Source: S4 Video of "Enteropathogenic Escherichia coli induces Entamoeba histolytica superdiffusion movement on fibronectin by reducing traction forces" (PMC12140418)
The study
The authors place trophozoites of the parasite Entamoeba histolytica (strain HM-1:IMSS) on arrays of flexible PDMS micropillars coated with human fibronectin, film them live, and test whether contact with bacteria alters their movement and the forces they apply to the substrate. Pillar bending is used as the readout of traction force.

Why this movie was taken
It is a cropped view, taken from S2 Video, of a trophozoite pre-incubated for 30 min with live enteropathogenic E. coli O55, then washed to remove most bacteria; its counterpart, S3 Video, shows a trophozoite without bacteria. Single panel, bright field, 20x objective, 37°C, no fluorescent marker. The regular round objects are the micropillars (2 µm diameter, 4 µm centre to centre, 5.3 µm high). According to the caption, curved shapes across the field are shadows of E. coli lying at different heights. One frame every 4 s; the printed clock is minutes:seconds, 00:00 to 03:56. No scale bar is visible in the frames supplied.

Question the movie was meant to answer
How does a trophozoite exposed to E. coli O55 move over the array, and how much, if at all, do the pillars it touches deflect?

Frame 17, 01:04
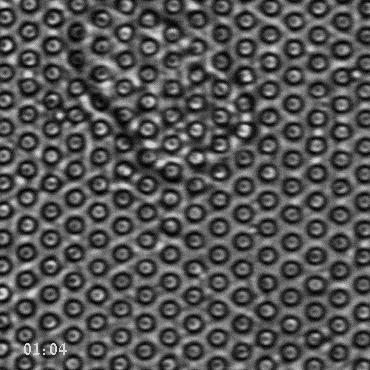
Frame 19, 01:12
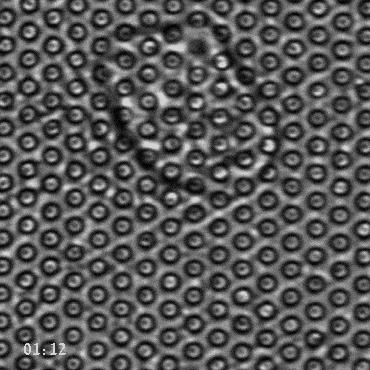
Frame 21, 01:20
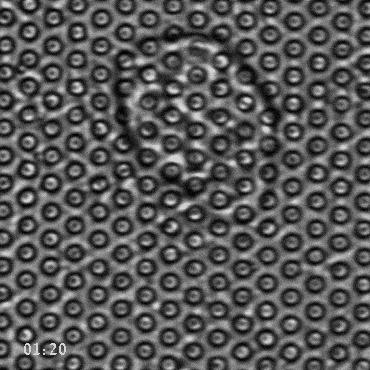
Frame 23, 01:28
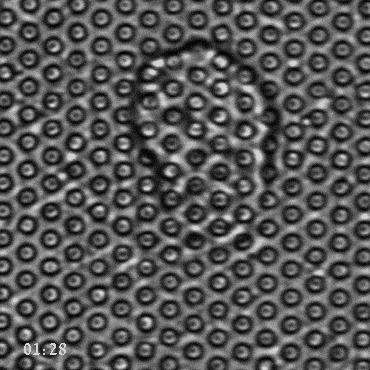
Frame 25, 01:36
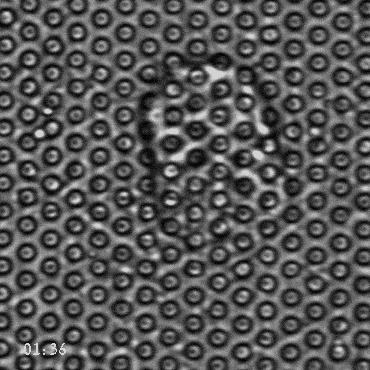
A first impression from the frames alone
The amoeba crosses tens of micrometres in a directed way, with no resolvable pillar bending and no rear recoil. Seen in frames: the cell covers and uncovers pillars along its path at a few tenths of a micrometre per second. Released pillars return to ordinary contrast on their lattice sites. The notes put held offsets at or below about 0.3 µm. They also report that the bacteria-free cell in S3 moves less and bends pillars more, so here weaker pulling goes with more travel. Estimate: with a PDMS modulus of about 2 MPa (assumed) and the stated pillar dimensions, stiffness is near 30 nN/µm, so a 0.2 µm limit still hides about 6 nN per pillar. Inference: the exposed cell may crawl by low-adhesion, friction-like coupling, with bacteria occupying or down-regulating fibronectin-binding sites. Forces shared over many pillars, or opposing pulls on one pillar, remain possible. One cell per condition cannot assign the cause to E. coli.

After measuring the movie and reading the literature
Bacteria-exposed amoeba travels fast while barely bending pillars
One amoeba filmed after contact with gut bacteria moved about 25 micrometres in a steady direction in 76 seconds and almost never held a pillar more than 0.2 micrometres off its place, which is the main result the paper itself reports.

Limits first: bending was measured in one exposed and one unexposed cell; adhesion was not measured, so cause is untested. A published Correction could not be read. 

The exposed amoeba crosses the field quickly and barely disturbs the pillars. The first reader saw this correctly in outline, and it is the source paper's title result.

While wholly in view the cell travels 25.5 µm in 76 s, 0.34 µm/s. The unexposed S3 cell ends 6.3 µm from its start after 236 s. In wide-field movies, 9 of 10 exposed tracks are straight (ratio above 0.75); 3 of 17 unexposed fragments reach 0.9 and one exceeds 0.12 µm/s.

I tracked pillars below pixel scale. Known shifts of 0.14-0.43 µm added to covered pillars were recovered almost fully, so the small values mean something. Covered S4 pillars sit a median 0.09 µm off rest, against 0.066 for bare pillars under bacterial shadows and 0.034 for all bare pillars. Offsets held for 20 s exceed 0.2 µm in 1% of 416 windows and never 0.3 µm; in S3, 17% of 790 exceed 0.2 µm. At rear release, 67 pillars lose about 0.03 µm of mean offset within 4 s and then rest. Large bending and recoil are absent, but 'none resolvable' is too strong: several nanonewtons per pillar could remain at 31 pN/nm.

A caution about the readout: at the rim the bright core of a pillar image moves inward and the dark ring outward, in both cells and more in S3. A rigid shift moves both the same way, so this is not simple displacement. My simulated edge shading gave the wrong sign, so the cause stays open. 

The paper reports the same pairing of speed and small deflection, lower peak force, inverse correlation, shorter actin adhesions and taller upper actin. Dead bacteria do not reproduce it, which weighs against passive blocking of fibronectin sites. Yet uncoated pillars also lower force while cells move slightly slower, so weak pulling alone does not explain the speed. Related work points both ways less sharply: this parasite is slower on fibronectin-coated glass, and Dictyostelium with fewer adhesions is faster.

Verdict: motion confirmed; weak bending confirmed within limits in one cell; low adhesion as cause remains an inference; already in the source paper.

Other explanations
1. Optical bias in apparent deflection. For: rim pillars shift OUTWARD in S3 by 0.08-0.10 µm where pulling should be inward. In both cells the bright core shifts inward and the dark ring outward: S3 +0.14 and -0.23, S4 +0.09 and -0.07 µm. Test run now: a rigid 0.288 µm shift moves core and ring the SAME way (0.22 and 0.25 in S4; 0.17 and 0.18 in S3), so the rim pattern is not rigid displacement. Against: a simulated dark band beside a bright band gave the OPPOSITE signs and only 0.02-0.04 µm, so my simple shading explanation failed. Refraction with defocus and pillar tilt were not simulated. The paper's force falls with no fibronectin and with inhibitors. Some distortion of the pillar image: 0.7. That it makes a sizeable part of the S3-S4 difference: 0.3.

2. Forces shared over many pillars, or opposing pulls on one pillar: not excluded, 0.3 as contributor.

3. Short contact: a fast cell leaves before force builds. Untested, 0.25.

4. Separate drive: bacteria raise motility through F-actin relocation to the upper cell, with low traction as a by-product. Consistent with Fig 7B and S2 Fig; inferred, 0.3.

5. Bacteria block or down-regulate fibronectin sites: no image evidence; dead O55 argues against passive blocking, 0.1.

6. Cell-to-cell variation: two cells cannot exclude it; S1/S2 counts and the paper's numbers argue against, 0.07.

Rivals overlap, so these do not sum to one.

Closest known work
Nearest: PMC12140418 (source, opened): the same result on more cells with controls. Left as new: only the release alignment and the core/ring image mismatch, each in one or two cells.

PMC11302856 (opened): E. histolytica adheres about 2.4-fold more strongly to fibronectin-coated glass (18.1 vs 7.4 nN) and migrates more slowly there. Same inverse relation; no bacteria, no pillars. The source's S2 Fig finds the opposite speed trend on pillars.

PMC10983970 (opened): Dictyostelium with fewer paxillin-dependent adhesions moves faster. Same principle, different amoeba, genetic cause.

PMC2447883 (abstract opening only): E. histolytica with enteropathogenic bacteria, adhesion and epithelial damage; no traction in the text seen.

PMC8666840 (abstract only): Dictyostelium traction patterns by migration mode.

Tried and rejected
Went against my reading: simulated edge shading gave the wrong sign and size for the rim pattern; uncoated pillars show low force without more speed; three S1 fragments are straight; a small backward offset before release is not explained.

Discarded methods: first detection included gaps between pillars; plain template matching recovered only 0.54-0.65 of injected shifts, replaced by a fit with gain 0.99-1.12. S4 stays below S3 at score thresholds 0.5-0.8, but at 0.8 only 3% of S3 covered positions remain, and possibly strongly bent pillars are lost more in S3. Early S4 masks include some bacterial shadow, so motion used frames 19-38. OpenCV unavailable. Correction unavailable.

